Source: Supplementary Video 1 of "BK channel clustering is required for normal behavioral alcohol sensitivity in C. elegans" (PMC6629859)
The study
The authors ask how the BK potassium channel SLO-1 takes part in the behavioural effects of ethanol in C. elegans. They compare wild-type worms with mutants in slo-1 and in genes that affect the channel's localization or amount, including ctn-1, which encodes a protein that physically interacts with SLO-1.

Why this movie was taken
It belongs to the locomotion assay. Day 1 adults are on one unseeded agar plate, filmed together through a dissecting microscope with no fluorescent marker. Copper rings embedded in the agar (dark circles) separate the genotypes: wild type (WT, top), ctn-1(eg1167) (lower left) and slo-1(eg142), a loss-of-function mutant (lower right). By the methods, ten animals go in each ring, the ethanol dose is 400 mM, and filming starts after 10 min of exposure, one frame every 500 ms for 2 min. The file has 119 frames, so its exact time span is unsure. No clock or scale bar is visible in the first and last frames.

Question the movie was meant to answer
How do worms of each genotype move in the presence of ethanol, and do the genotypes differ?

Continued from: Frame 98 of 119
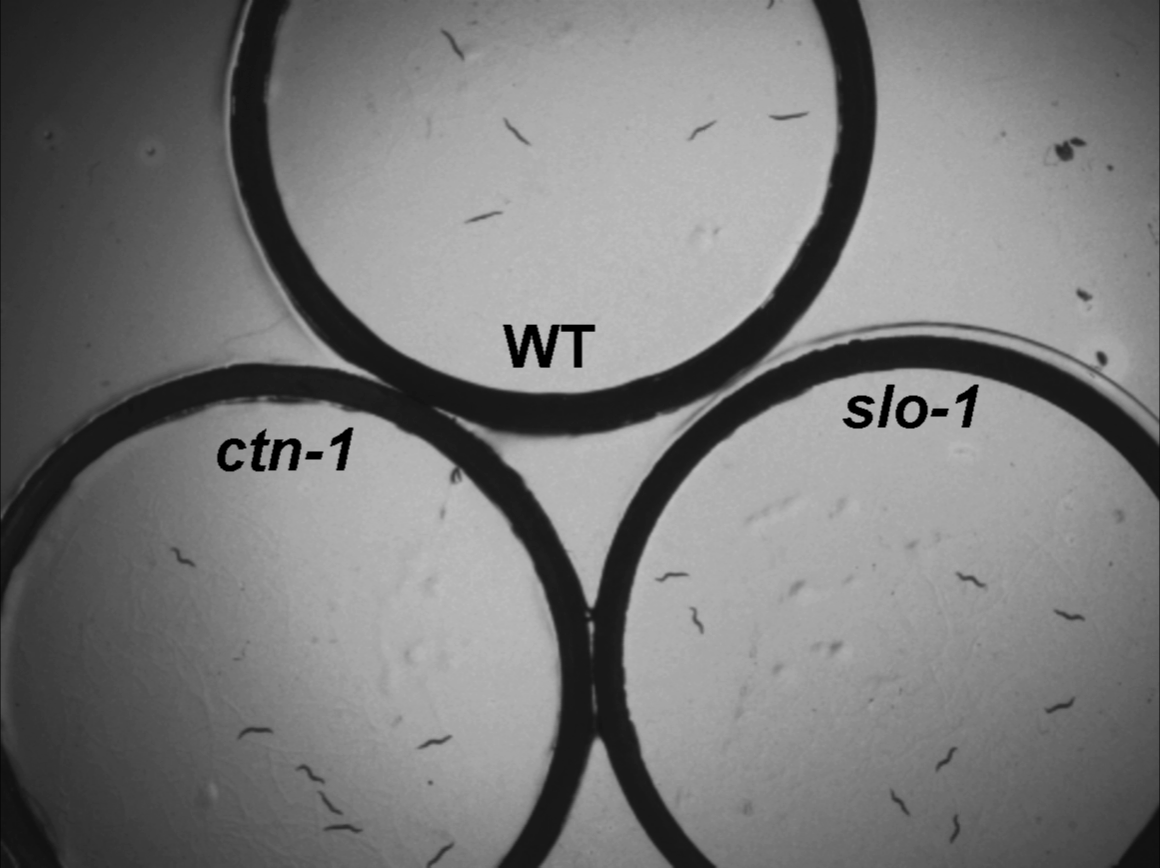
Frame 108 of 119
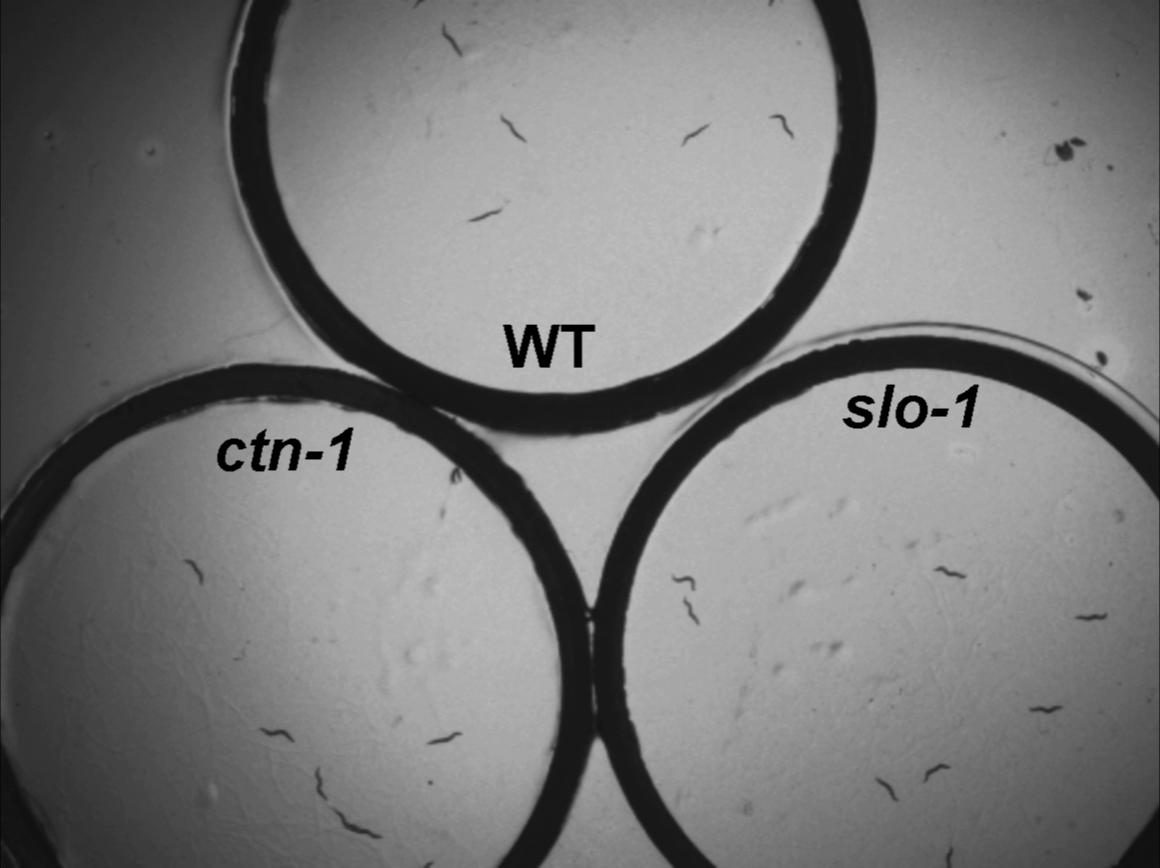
Wild-type worms can still run a reversal and turn in ethanol. The nearly straight worm nearest the ring's inner edge first forms a wave and backs away from the edge by nearly half a body length within about a nominal 1.5 to 2 seconds. Its leading end then bends aside, and by 5 seconds most of the body has followed it roughly crosswise to the old axis, with the rear end still hooked. Backward and forward slides nearly cancel, so the net shift is only about a fifth of a body length. The motor circuit can therefore switch direction, contract strongly on one side and pass the bend rearward, if only occasionally. The other wild-type worms barely move, although the lowest briefly deepens into an S in place.

Without SLO-1, direction switching persists. The two slo-1 worms near their ring's inner edge each slide one way, then back up after roughly 1.5 to 3 seconds, one folding into a hook as they approach each other. Most others shift a third to a full body length.

Most trackable ctn-1 worms shift about a third to two-thirds, and two of three touching neighbours probably overlap. These overlapping ranges still do not support ranking the mutants.

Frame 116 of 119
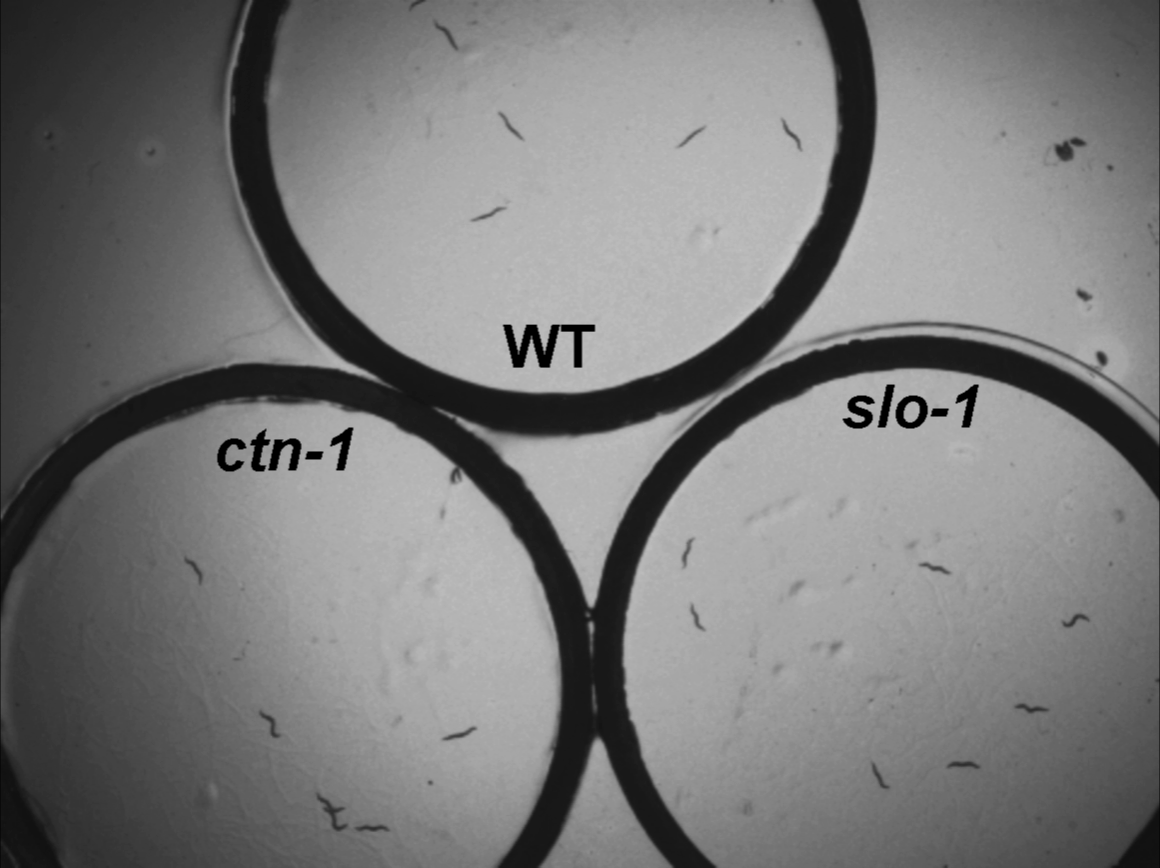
A wild-type worm finishes its turn in ethanol and crawls away slowly, with pauses. The hooked animal opens within about a nominal 1.5 seconds as it shifts roughly a quarter of a body length, nearly stops for about 1.5 seconds in a shallow curve, then begins to bend again, for a total of about two-fifths. Thrust therefore follows the turn, and what is weak is probably the steady renewal of waves, consistent with SLO-1 limiting motor drive. The other wild-type worms barely move.

Without SLO-1, contraction keeps renewing into waves. One worm tightens its hook, unfolds through a C and slides away as an S on a new heading, while its neighbour moves a short way and then backs up. Most others shift about two-fifths to three-quarters of a body length.

Among ctn-1 worms, the isolated animal hardly moves, another bends onto a new heading, and a third advances about half a body length. The touching group now resolves into three, supporting the overlap suspected at frame 108. Escape from ethanol's depression thus persists in both mutants, but their ranking remains open.

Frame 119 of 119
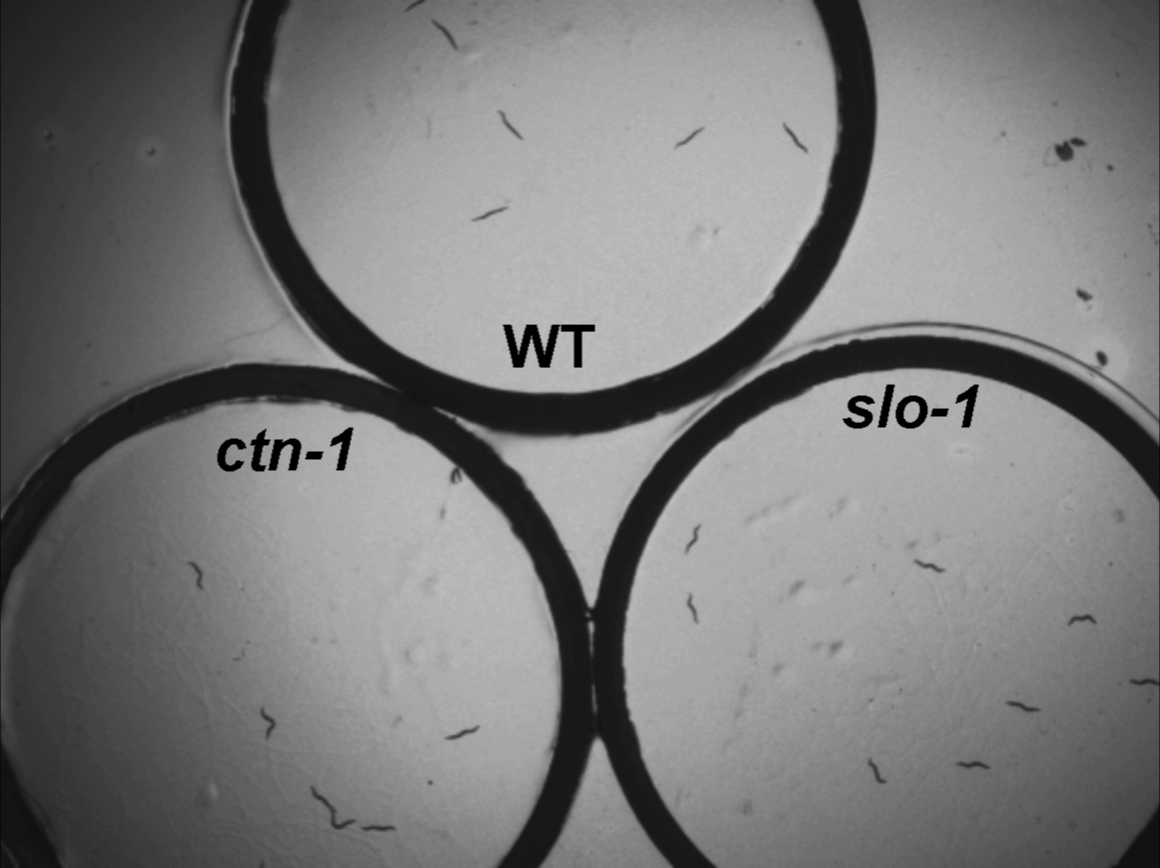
The slo-1 worms are still passing waves down the body in ethanol as the movie ends. In a nominal 1.5 seconds most advance about a fifth to nearly half a body length. One near the outer side of the ring changes from an S to an arched wave with little net travel, and another enters from the hidden part of the ring.

The ctn-1 worms also renew their bends but shift less, by about a quarter of a body length at most. The isolated one deepens from a shallow curve to an S as it creeps.

The wild-type worm that had turned is creeping on after its pause, by about a seventh of a body length, while its body flattens nearly straight. Its drive is therefore weak and intermittent but not spent. The others barely move.

The movie therefore shows lasting depression of crawling in wild type relative to both mutants. That fits ethanol acting through correctly placed SLO-1, but without drug-free controls it cannot prove this, and ctn-1 escape may be partial.

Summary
Crawling needs motor neurons to excite one side of the body wall while the other relaxes, and bends to travel along the body. SLO-1 limits presynaptic calcium entry, and earlier work shows that ethanol raises its current and that SLO-1 in neurons alone restores ethanol sensitivity to slo-1 mutants (PMC4158801). Frame 1 nearly matches frame 119, so it probably belongs at the end; the usable sequence runs from frames 2 to 119, nominally 0.5 to 59 s, or about twice that if alternate frames were dropped. Throughout, most slo-1 and ctn-1 worms renew deep bends, travel, reverse and turn. Wild-type worms are shallower and slow, but they keep the whole steering programme. The lowest one backs up, bends its head, folds into a U and threads through it to face almost the opposite way (17 to 29 s, frames 34 to 57). Another backs up, turns and crawls off with pauses (49 to 59 s, frames 99 to 119). The three central ones creep about 0.8 to 1.5 body lengths between frames 26 and 119, and one clustered worm travels nearly three. Depression is deep but incomplete; wild-type speed is nearly level across the movie.

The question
In ethanol, wild-type worms crawl slowly with shallow bends, whereas slo-1 and ctn-1 worms keep wave-like bodies and move much more. Typical speeds over 2.5 s steps are about 0.04 body lengths per nominal second in wild type, 0.12 in ctn-1 and 0.16 in slo-1, and wild-type tracks barely overlap the mutants. Frames 12 to 26, 40 to 59 and 82 to 98 show this best. The movie clearly answers whether each mutant differs from wild type in ethanol. It only partly answers how the mutants compare: ctn-1 is about a quarter slower than slo-1, but ranges overlap, contacts break up tracks, and the difference is borderline. It does not show that ethanol causes the difference, or through SLO-1, because there are no untreated worms, one plate is shown, and several animals are out of view.

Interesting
First, wild-type worms can still reverse and make deep turns, but slowly: one turn took 9 to 10 s, against about 1 to 3 s for hook turns in mutants. Ethanol may slow and space out waves more than it blocks contraction or the turning sequence. I am confident that these turns occur, but they are few and the cause is unknown. Curvature tracking with motor-neuron and muscle calcium imaging, with and without ethanol, would test it.

Second, ctn-1 worms bend about as deeply as slo-1 worms (sideways extent near 0.09 body length in both, about 0.06 in wild type) but often travel less (frames 40, 98, 119). Some SLO-1 may remain responsive: loss of ERG-28, which lowers presynaptic SLO-1, also gives weaker ethanol resistance than slo-1 loss (PMC5295816). CTN-1 loss may instead alter muscle or pausing independently. Neuronal CTN-1 restores the sluggish crawling of overactive slo-1 worms, while muscle CTN-1 does not (PMC2928805), which favours a synaptic site. Confidence is low. Tracking ctn-1, slo-1 and double mutants on both plate types, plus tissue-specific ctn-1 rescue, could separate these.

Third, slo-1 worms reverse and make tight turns often (frames 73, 82, 98, 108), but wild-type worms do so occasionally too, so direction-switching circuits work in ethanol with or without SLO-1. Whether the slo-1 rate is unusual is unknown. Counting events per animal with and without ethanol, with neuron-specific slo-1 rescue, would tell.

